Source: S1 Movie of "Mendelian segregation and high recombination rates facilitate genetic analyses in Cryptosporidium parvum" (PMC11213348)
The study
The authors cross two transgenic C. parvum lines, one with mCherry replacing the uprt gene on chromosome 1, the other with GFP replacing the tk gene on chromosome 5, and use the colours of the offspring to study how chromosomes are inherited. An oocyst holds four haploid sporozoites.

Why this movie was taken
To follow in live culture the offspring of single crossed oocysts. Double-positive (mCherry and GFP, "yellow") F1 oocysts were sorted from air-liquid interface cultures and put on a monolayer of human HCT-8 cells at 37°C. Red is mCherry, green is GFP, both together look yellow; the grey image appears to be transmitted light showing the host cells. Widefield epifluorescence, 40X, one image every 20 min for 30 h. One picture fills the left part of the frame; the black areas at right and bottom are empty. No clock or scale bar is visible in the frames supplied; whether the file is one continuous sequence is unsure.

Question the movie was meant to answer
What colours do the parasites from a crossed oocyst show, and do these change over time?

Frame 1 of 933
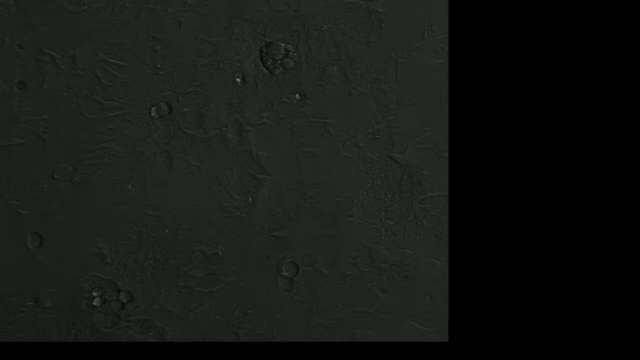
Crossed *Cryptosporidium* oocysts have been placed on human HCT-8 epithelial cells, and each parent's reporter tracks one chromosome: mCherry marks chromosome 1 and GFP chromosome 5. The zygote is the parasite's only diploid stage. Meiosis inside the oocyst yields four haploid sporozoites, which normally excyst at 37°C, glide, and invade the host cell's apical edge. There each becomes a trophozoite, then a meront that in other HCT-8 cultures releases its merozoites about 12.6 hours after invasion (PMC9015140).

Because the two markers lie on different chromosomes, a sporozoite could inherit both, either one or neither. Its initial fluorescence may mislead, however: protein made in the zygote before meiosis could be shared among all four sporozoites. Growth and new synthesis should then dilute the inherited protein and expose each parasite's own genes.

At this point four tiny, well-separated parasite bodies lie on the layer. Three carry overlapping mCherry and GFP, and the fourth is fainter with a slight mCherry lean too weak to interpret. Four is the number of sporozoites in one oocyst, and each body is only about an eighth as wide as a rounded host cell, so this is probably one oocyst already opened and its sporozoites spread out. Unopened oocysts cannot be excluded at this resolution. The host cells form a flat, nearly continuous layer; the few rounded or vacuolated cells are probably dividing or dying and carry no reporter signal.

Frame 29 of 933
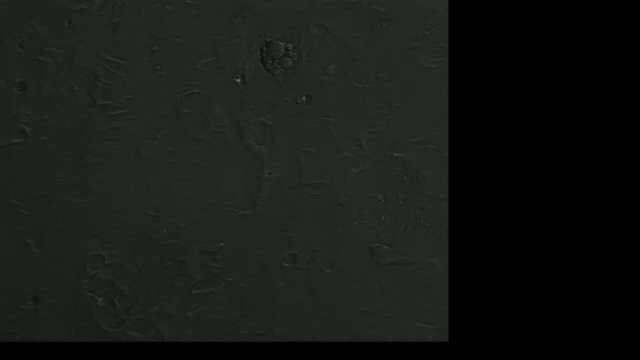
One parasite is still on the move while the other three have come to rest. The brightest body has shifted by about two rounded-host-cell widths in a single new picture and now sits at the edge of a central host cell, where a trace of mCherry and GFP marks it. Gliding by a sporozoite covers such a distance easily within one 20-minute gap, though a loose body carried by fluid would look the same. The other three lie within a tiny fraction of a host-cell width of their first positions, which suits sporozoites attached to or already inside host cells. No invasion is seen directly.

The reporters of the resting bodies are barely readable here because colour is lost when a new picture first appears in the compressed video. This is not dilution or segregation, since existing protein should outlast such a short interval.

The host layer is active. Several rounded cells, including a doublet, no longer stand out, and flatter outlines occupy some of their sites. Most were probably mitotic cells that divided and respread, though some may have detached. The vacuolated cell stays rounded, which fits a dying cell better than a dividing one.

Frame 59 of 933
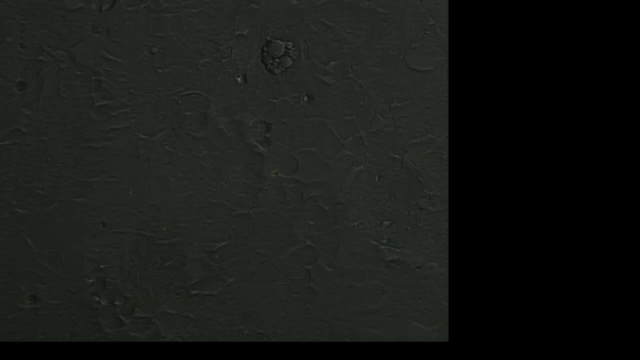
The mobile parasite has now nearly stopped. It stays at the edge of a central host cell with clear mCherry and GFP and shifts less than half a rounded-cell width into the newest picture, while the neighbouring borders reshape around it. It is probably stuck to, or entering, a host cell that moves beneath it. Sporozoites can glide much farther than this between pictures.

Two of the other three bodies also keep faint mCherry plus GFP at their original sites, and the third is a colourless speck. None has grown and no markers have separated, as expected this early, when zygote-made protein could still hide each sporozoite's genotype. Unopened oocysts remain possible.

The HCT-8 cells keep moving and changing shape, and one above the mobile parasite has become more rounded, perhaps to divide. The vacuolated cell remains rounded and in place, which still fits a dying cell.

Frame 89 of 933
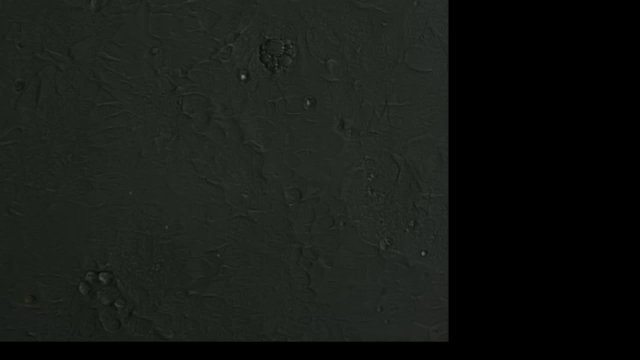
One parasite is lost while three stay settled. The mCherry-plus-GFP body beside the central host cell keeps its place through the first picture, then is gone in the next as that cell's outline is remodelled, and no body with its signal appears elsewhere in the field. It may have detached, glided out of view or died; its genotype can no longer be read. If the four bodies came from one oocyst, one of the four meiotic products is now missing.

The three remaining bodies lie in a rough row across the layer at the sites they have held since the start, which favours residence on or in host cells over gliding. All three now show mCherry with some GFP, including the end body nearest the granular patch, whose signal had been unreadable. None has grown, and small tint differences at this brightness are no evidence of segregation.

The rounded host cell above the lost body no longer stands out, having respread or detached. Toward the lower left, several host cells or large blebs have swollen again into a lobed cluster. This suggests local injury or death, although clustered mitotic rounding is possible; nothing links it to infection.

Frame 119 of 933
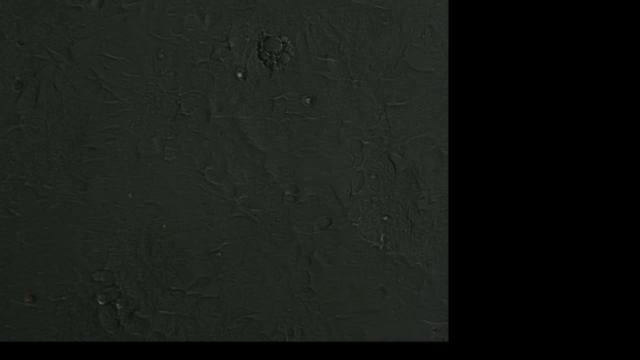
The three parasites stay put, which fits bodies anchored to or inside host cells better than gliding sporozoites. Each lies within a small fraction of a host-cell width of its earlier position after one new picture, although the surrounding borders have been remodelled. All three still carry mCherry with GFP. The middle body of the row is the most evenly mixed and the one nearest the granular patch has the least GFP, but these differences are no larger than the flicker between frames, so they are not evidence of segregation. None has grown, and zygote-made protein could still account for the double signal.

The lobed host cluster has partly collapsed, with its upper lobes replaced by flatter outlines. Respreading after division or bleb retraction would explain this, weakening the injury reading, though detachment of dead cells is possible. A rounded cell near the persistent vacuolated one has a faint mCherry-channel tint, probably autofluorescence of a dying cell.

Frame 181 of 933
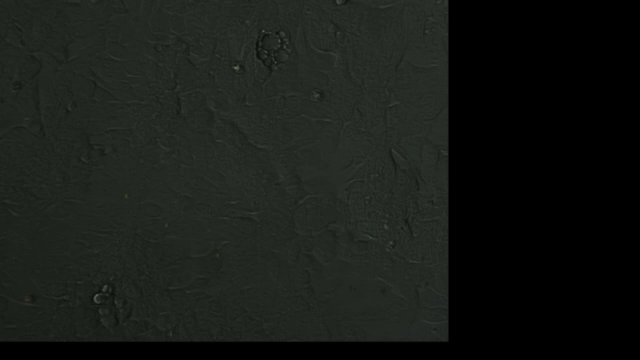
The parasites appear settled and are still too small to show any marker separation. Two new pictures pass, about 40 minutes if each is one 20-minute step, and all three bodies stay within a fraction of a host-cell width of their places while the monolayer rearranges. All carry mCherry with weaker GFP. The end body far from the granular patch is slightly broader than at the start, but this is at the resolution limit and not reliable as trophozoite growth. In other cultures the parasite keeps a single nucleus for about the first eight hours (PMC9015140), so little enlargement is expected yet. The general lean toward mCherry is within the noise, and protein inherited from the zygote could still explain the double signal.

Rounded host cells toward the right flatten out, probably after division. The lobed cluster shrinks to a few small, rounded lobes, which revives blebbing or death as an explanation. The tinted rounded cell near the vacuolated one has lost most of its tint, so that signal was not accumulating reporter.

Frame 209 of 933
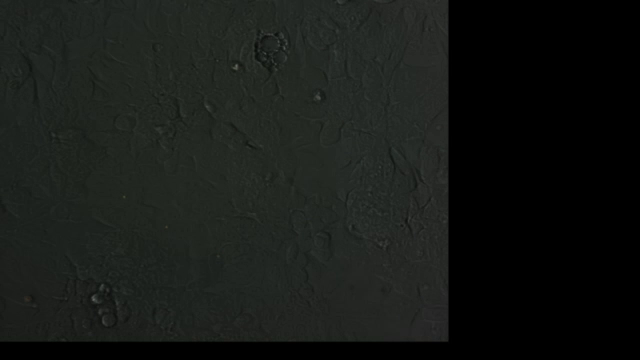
The parasites remain in place without visible growth. All three faint bodies lie within a fraction of a host-cell width of their earlier sites while the monolayer around them is reshaped, which still favours attachment to or residence inside host cells. All are again tiny points. Their fluorescence is weaker and unevenly coloured as this new picture first appears: two keep some mCherry and GFP, and the one nearest the granular patch is nearly neutral. All are too dim here to tell protein dilution from an effect of focus or compression, and none shows convincing separation of mCherry from GFP.

The host cells change in one late step after little visible movement. Several rounded outlines appear left of the granular host patch, perhaps cells rounding for mitosis. A lobe of the lower cluster becomes rounder and better defined, so that cluster is not simply shrinking, and continued blebbing fits. The vacuolated cell barely changes.

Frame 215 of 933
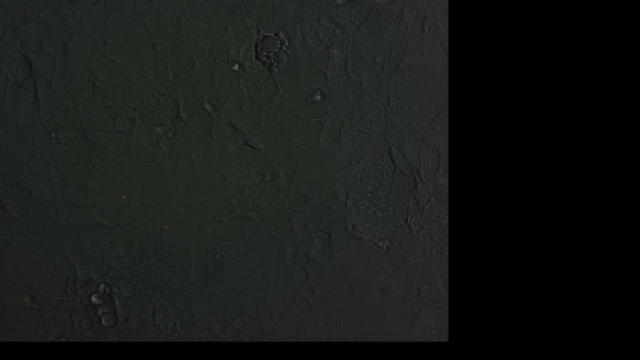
The parasites did not visibly change over this interval. The host borders, the vacuolated cell and the lobed cluster all keep the same outlines, so these frames repeat one exposure.

The reporter signal nevertheless strengthens in all three bodies. Because nothing else moved or grew, this is video colour compression, not new reporter synthesis, and the paling just before was neither protein dilution nor a focus change. Two bodies lean toward mCherry and the third looks more evenly mixed, but such shifts cannot be read as segregation.

Seven pictures after the start, a little over two hours if each is a 20-minute step, all three bodies therefore still appear to carry both proteins. That fits zygote-made protein persisting in small, ungrown parasites or a sporozoite that inherited both markers. The rounded cell beside the vacuolated one also loses its tint without changing shape, so that tint is no sign of reporter either.

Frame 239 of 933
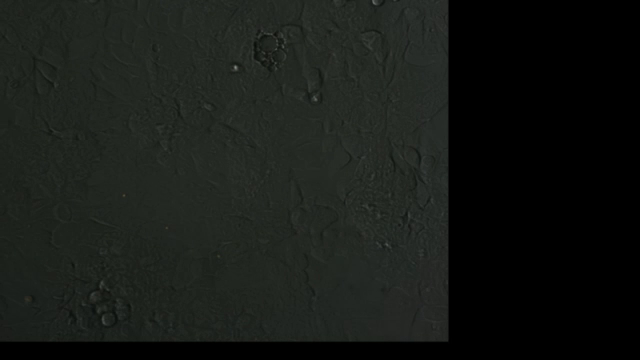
The parasites stay put and do not grow, while the host layer keeps remodelling around them. One new picture appears, and all three bodies remain within a tiny fraction of a host-cell width of their earlier sites, so each is still probably attached to or inside a host cell. All keep mCherry with some GFP. The body far from the granular patch leans most toward mCherry and the other two look more mixed, but similar tint shifts have come and gone without any biological change, so this is too weak to call unequal protein loss, genotype-driven expression or segregation.

Among the HCT-8 cells, two convex, rounded outlines appear beside the granular patch, probably cells rounding for division or being squeezed by neighbours. The lobed cluster gains rounded lobes on one side while others lose contrast, which fits continued blebbing. The vacuolated cell persists nearly unchanged, so it is probably inert.

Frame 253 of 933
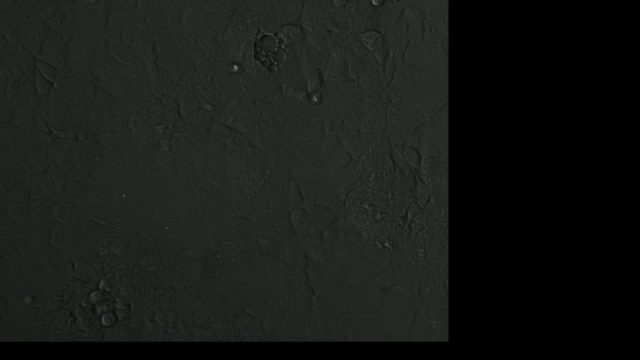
The parasites and host cells did not visibly change, and this is the same exposure again. Every HCT-8 border, the rounded outlines beside the granular patch, the lobed cluster and the vacuolated cell keep the same shape. A living monolayer that remodelled at earlier steps would be unlikely to hold this still, so no biological time has passed.

The tints of the three bodies shift slightly without any growth or movement, which is video compression and again gives no support for unequal protein loss or early genotype-driven expression. All three bodies still most likely carry both proteins, and zygote-made protein and a sporozoite that inherited both markers remain indistinguishable.

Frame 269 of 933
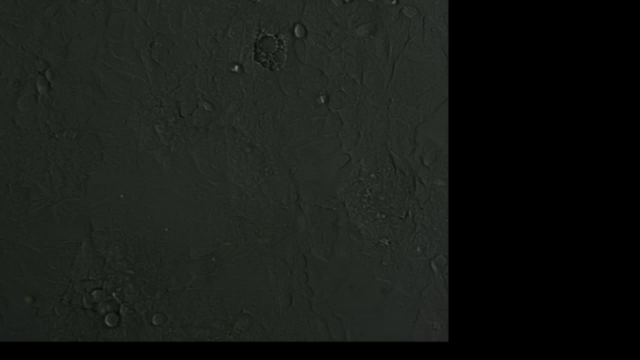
The host layer is remodelling again while the parasites stay small, so this is a genuinely new exposure. HCT-8 cells have rounded up beside the vacuolated cell and next to the lobed cluster, and an angular cell near the left edge has given way to two small rounded bodies. Mitotic rounding is likely for some, but rounding before death is possible and no division is seen. The convex outlines beside the granular patch have meanwhile flattened or lost contrast.

All three parasite candidates keep both mCherry and GFP. Two barely move, while the third shifts by perhaps a fifth of a host-cell width. The vacuolated cell has not moved, so this is not stage drift; a crawling host cell probably carried that body. The third is slightly clearer but no larger, so there is no sign of meront growth. A larger, blurred, faintly tinted body near the lower-left edge stays in place and could be an out-of-focus oocyst or an autofluorescent dead cell.

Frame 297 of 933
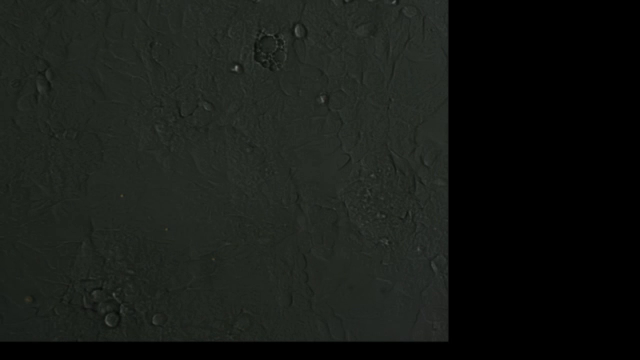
The parasites and host cells did not visibly change, and this is the same exposure held on screen. The HCT-8 borders, the rounded cells beside the vacuolated one and the lobed cluster all keep their outlines, and the three parasite bodies keep their places and size. The two bodies that now look paler beside the clearly mCherry-plus-GFP one changed without moving or growing, so this is compression rather than protein dilution or segregation. The blurred body near the lower-left edge only flickers in tint, so it still cannot be identified as an oocyst or a dying cell.

The clock matters for judging development. Each picture is held for about 30 frames, so the whole file has room for only about 31 pictures: roughly ten hours at one picture per 20 minutes, or hourly samples if it spans 30 hours. At nine hours, small ungrown bodies would be slow; at about three hours they would simply be young trophozoites, which in other cultures stay single-nucleated for about eight hours (PMC9015140). The second reading needs no stalled parasites or unopened oocysts.

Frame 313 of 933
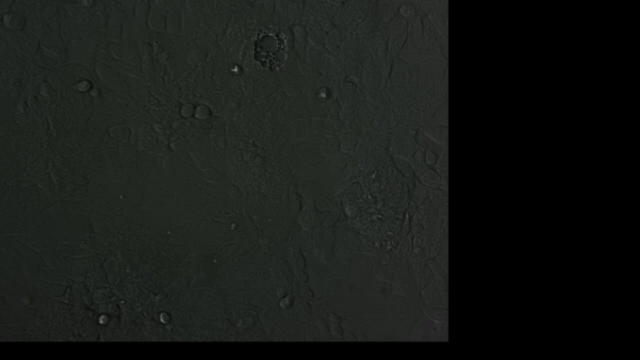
The HCT-8 layer is still proliferating and turning over, while the parasites stay small. Below the vacuolated cell, two equal, rounded cells now sit pressed together where an irregular outline lay before, most likely daughters just after cytokinesis, although the division itself falls between exposures. The rounded cell beside the vacuolated one has flattened or detached, another has rounded nearer the lower right, and the lobed cluster has lost most of its swollen lobes, through bleb retraction, respreading or loss of dead cells. All this appears in a single step, then holds still.

The three parasite candidates shift slightly while the vacuolated cell stays put, so moving host cells probably carry them. They still show no growth. Their mixed mCherry and GFP signal survives the step and pales only afterwards, with nothing moving, so that paling is compression rather than segregation. Persisting zygote-made protein remains possible. A small new body near them has no clear reporter and is probably host debris or a bleb.

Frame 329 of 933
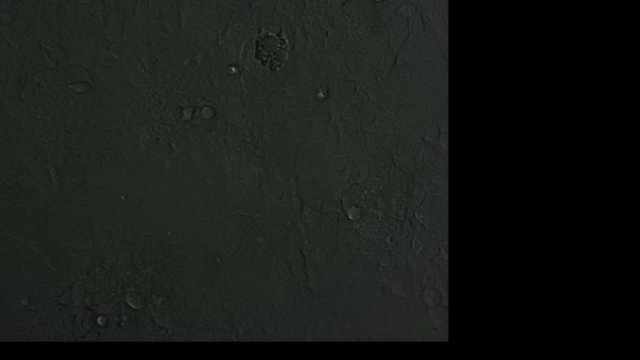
The HCT-8 layer turns over again while the parasites remain small. The two likely daughter cells below the vacuolated cell, previously pressed together, now stand apart with a gap between them and less even outlines. This supports the reading of a recent division, with the daughters separating as they begin to spread. The rounded cell to their left has become a low spindle, which fits readhesion, and the one near the lower right has flattened or detached. A cell or bleb in the granular patch has become sharply rounded, perhaps for mitosis or death.

The vacuolated cell keeps the same large vacuole, smaller companion and rim of tiny vacuoles it has had since the start. This stability is unlike active fusion or division and still suits a degenerate or inert cell.

The three parasite bodies shift only slightly, probably with their host cells, and show no growth. One keeps a warm tint and the others look paler, too weak to indicate segregation. The small reporter-free body near them is gone, which fits debris or a bleb.

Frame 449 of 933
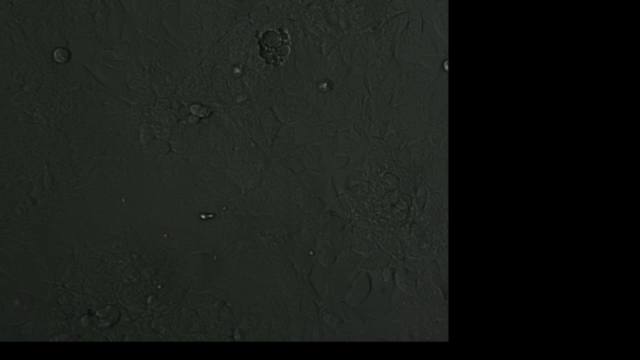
The parasites remain small and in place while the HCT-8 layer passes through several rounds of cell rounding and respreading. All three bodies shift by only a fraction of a host-cell width, in different directions from the vacuolated cell, so moving host cells probably carry them. None has enlarged, which is no surprise if this is about five hours in (15 pictures at 20 minutes each), before nuclear division begins in other cultures. One still looks mixed and two lean toward mCherry, a difference no larger than earlier compression shifts and not evidence of segregation.

The likely daughter cells first flatten, then rounded cells reappear at their site and end as a compact cluster. This fits continued contraction or fresh rounding better than simple spreading after division. A cell rounds near the left edge and stays round, which could be slow mitosis or death, while another against the vacuolated cell rounds and is gone two exposures later. The new irregular, bright body near the parasites has no clear reporter and is probably debris.

Hourly sampling of a longer recording is not excluded, but it would make these parasites unusually slow.

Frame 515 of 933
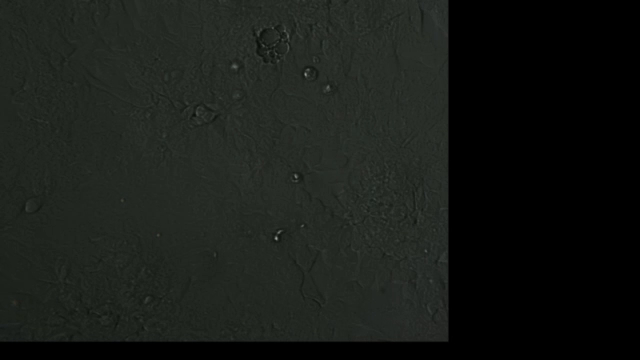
The HCT-8 layer is still dividing and turning over, while the parasites show no sign of development. Beside the granular patch two equal, rounded cells appear pressed together, most likely daughters at the end of cytokinesis. By the next new exposure the pair is gone and only low outlines remain, so they probably respread, though detachment is possible. The long-rounded cell toward the upper left gains a smaller lobe and then vanishes, which fits late division or blebbing death. The compact cluster at the centre flattens into angular cells, and another cell rounds beside the vacuolated one.

The three parasite candidates stay in the same area. One shifts perhaps a quarter of a host-cell width, probably with its host cell, and none enlarges into an obvious meront. Two keep a trace of warm tint and the third looks nearly neutral, within the range of earlier compression shifts, so segregation remains unreadable. The bright reporter-free body travels farther than any of them and changes shape, supporting loose debris.

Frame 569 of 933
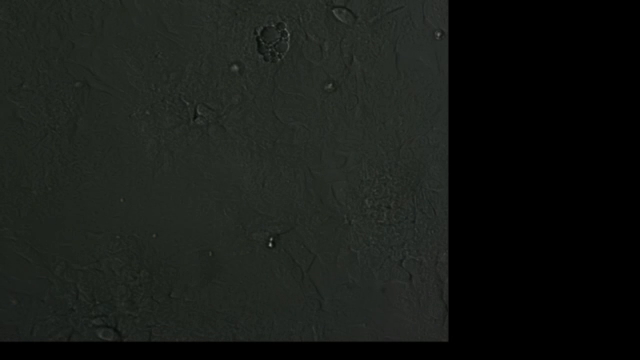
The parasites' first-made fluorescence has faded, with no growth yet and no marker separation, while the HCT-8 cells turn over through two new exposures. All three bodies look nearly neutral and are paler than in the first half of the movie. Loss or dilution of zygote-made protein would do this, and a haploid parasite making little reporter of its own would look the same. Bleaching and compression contribute, because the background tint varies and the autofluorescent body near the lower-left edge also dims. If each picture is a 20-minute step, about six hours have passed, and small single-nucleus trophozoites are what other cultures show at this age (PMC9015140). Stalled parasites are then not needed, although they remain possible if the recording is longer.

Two of the three bodies shift slightly in the same direction while the third and the vacuolated cell hold still, so stage drift is unlikely; neighbouring host cells probably carry those two together.

The rounded host cell beside the vacuolated one disappears in one step, through respreading or detachment. The oval cell near the left edge loses contrast and then vanishes, which fits gradual flattening. The central cluster flattens further, and two new spindle-shaped cells stand out at opposite edges of the field, perhaps starting to round up or respreading.

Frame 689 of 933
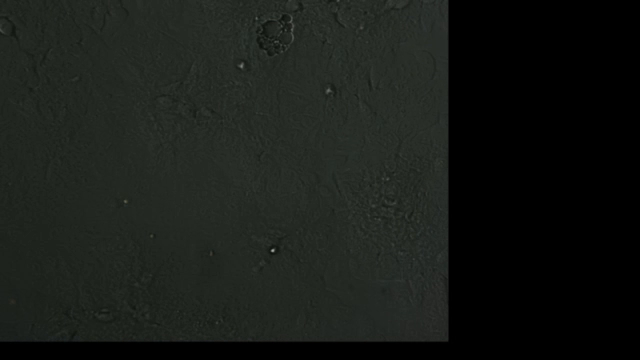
Two parasites begin to make their own reporter, and the cells around them keep dividing. The end body far from the granular patch brightens in both mCherry and GFP from the second of four new pictures, and by the last it is about three times brighter than at the start of the interval, without a clear increase in size. The body at the other end of the row gains a faint mCherry signal in the last picture, with no detectable GFP. The middle body does not brighten in either. A steady rise over successive pictures while the autofluorescent body and the middle parasite do not rise is not a compression flicker, so new synthesis from each parasite's own genome is the likely cause. The mCherry-only sign is still too weak to be sure of.

At 20 minutes per picture this is seven to eight hours in, close to when meronts in other cultures start nuclear division (PMC9015140). That timing argues for growing parasites rather than oocysts, stalled bodies or debris.

Near the lower right edge, a host cell rounds into an oval, appears as two rounded bodies pressed together at the next new exposure, and leaves no rounded outline at the one after. That order fits mitosis, cytokinesis and respreading better than blebbing death. Several cells at the upper left also round and mostly flatten, and a large cell rounds beside the central cluster for one exposure only. The two-lobed bright body becomes compact, still resembling debris.

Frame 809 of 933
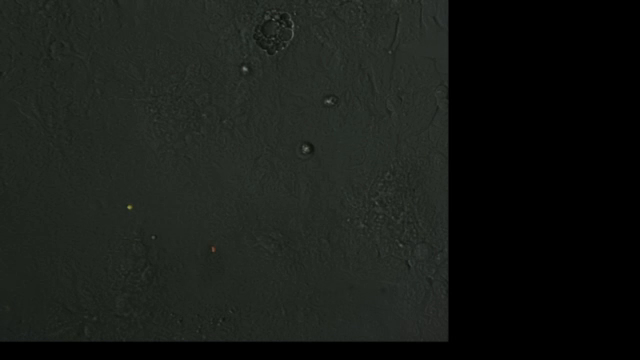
Two parasites are growing meronts that make their own reporters, and their markers differ. The end body far from the granular patch carries both mCherry and GFP, and each rises together about threefold over four new pictures. The body at the other end shows mCherry rising about fivefold with no GFP beyond a faint spill of the bright signal. The difference holds in every picture, so compression cannot explain it. The simplest reading is that one inherited both marked chromosomes and the other only chromosome 1's marker, with new synthesis now outweighing protein inherited from the zygote. The double-positive body has also widened by about a quarter, consistent with growth, though brightness adds to apparent size.

At 20 minutes per picture this is about eight to nine hours in, when meronts in other cultures pass through rapid nuclear divisions (PMC9015140).

The middle body stays in place without mCherry or GFP. It carried both at the start, so it is no mere debris: it has lost its inherited protein and made no detectable replacement. It is probably a parasite that inherited neither marker, although a dead or non-expressing one would look alike. Descent of all three from one oocyst is likely from their number and start, but unproven.

Rounded HCT-8 cells near the centre briefly give way to small bright bodies, consistent with blebbing or division.

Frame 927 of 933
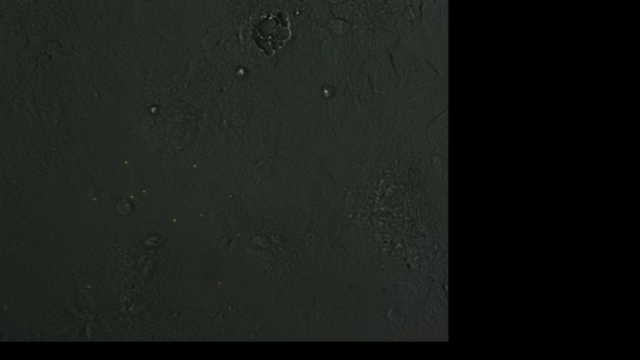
The parasites have completed a round of asexual replication: both bright bodies were meronts, and they have released merozoites. Each brightened further through two new pictures, consistent with continued reporter synthesis. Then, within a single new picture, both disappeared and small, dimmer points about half as wide lay scattered around their sites. At 20 minutes per picture this is about ten hours after the recording began, close to the mean of 12.6 hours from invasion to egress in other cultures (PMC9015140) if the parasites invaded somewhat before imaging started. Near-simultaneous release suggests they invaded at similar times.

Seven points carry mCherry and GFP, six near the double-positive meront and one farther off beyond the dark host patch. That is more than an oocyst's four sporozoites and close to the usual eight merozoites. Three near the other meront show only mCherry, so some of its progeny have been missed or left the field. Offspring thus keep their parent's markers, as mitotic copies of a haploid genome should. The parents' difference probably arose at meiosis, with chromosomes 1 and 5 inherited separately. The faintly tinted body at the far edge of the layer has been drifting there since the start and is not a merozoite.

The middle, marker-free body disappeared two pictures before this release, as a host cell at its site became sharply outlined and then rounded. An unmarked meront's egress or host-cell loss would both look this way. A host cell at the double-positive meront's site is now rounded, perhaps damaged by egress.

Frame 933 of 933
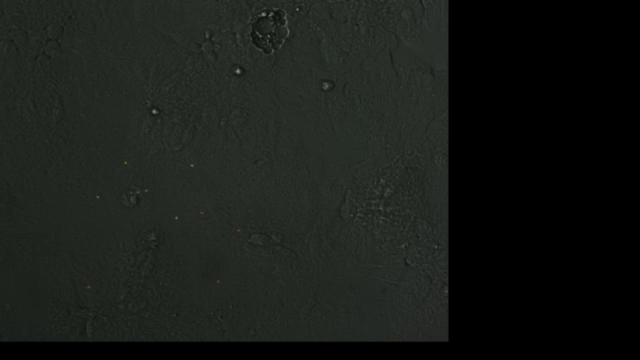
The merozoites released at egress have settled, probably by attaching to or invading new host cells, to begin a second asexual cycle. All seven double-positive points and three mCherry-only points survive the one new exposure and shift only slightly. Free merozoites glide far in minutes, so such stability suggests host contact, although invasion itself is not seen. One double-positive point moves with the rounded host cell beside it, as an attached or internalised parasite would.

Each group keeps its markers, supporting stable inheritance through mitotic replication; the double-positive points' later lean toward mCherry, with nothing moving, is compression. The faintly tinted body at the far lower-left edge fades as it reaches the edge of view; present since the start, it is an autofluorescent cell or debris rather than a merozoite.

The rounded host cell persists with a more textured interior, which fits egress damage or mitosis. Near the vacuolated cell, another HCT-8 cell becomes star-shaped with thin processes, probably retraction fibres left during rounding.

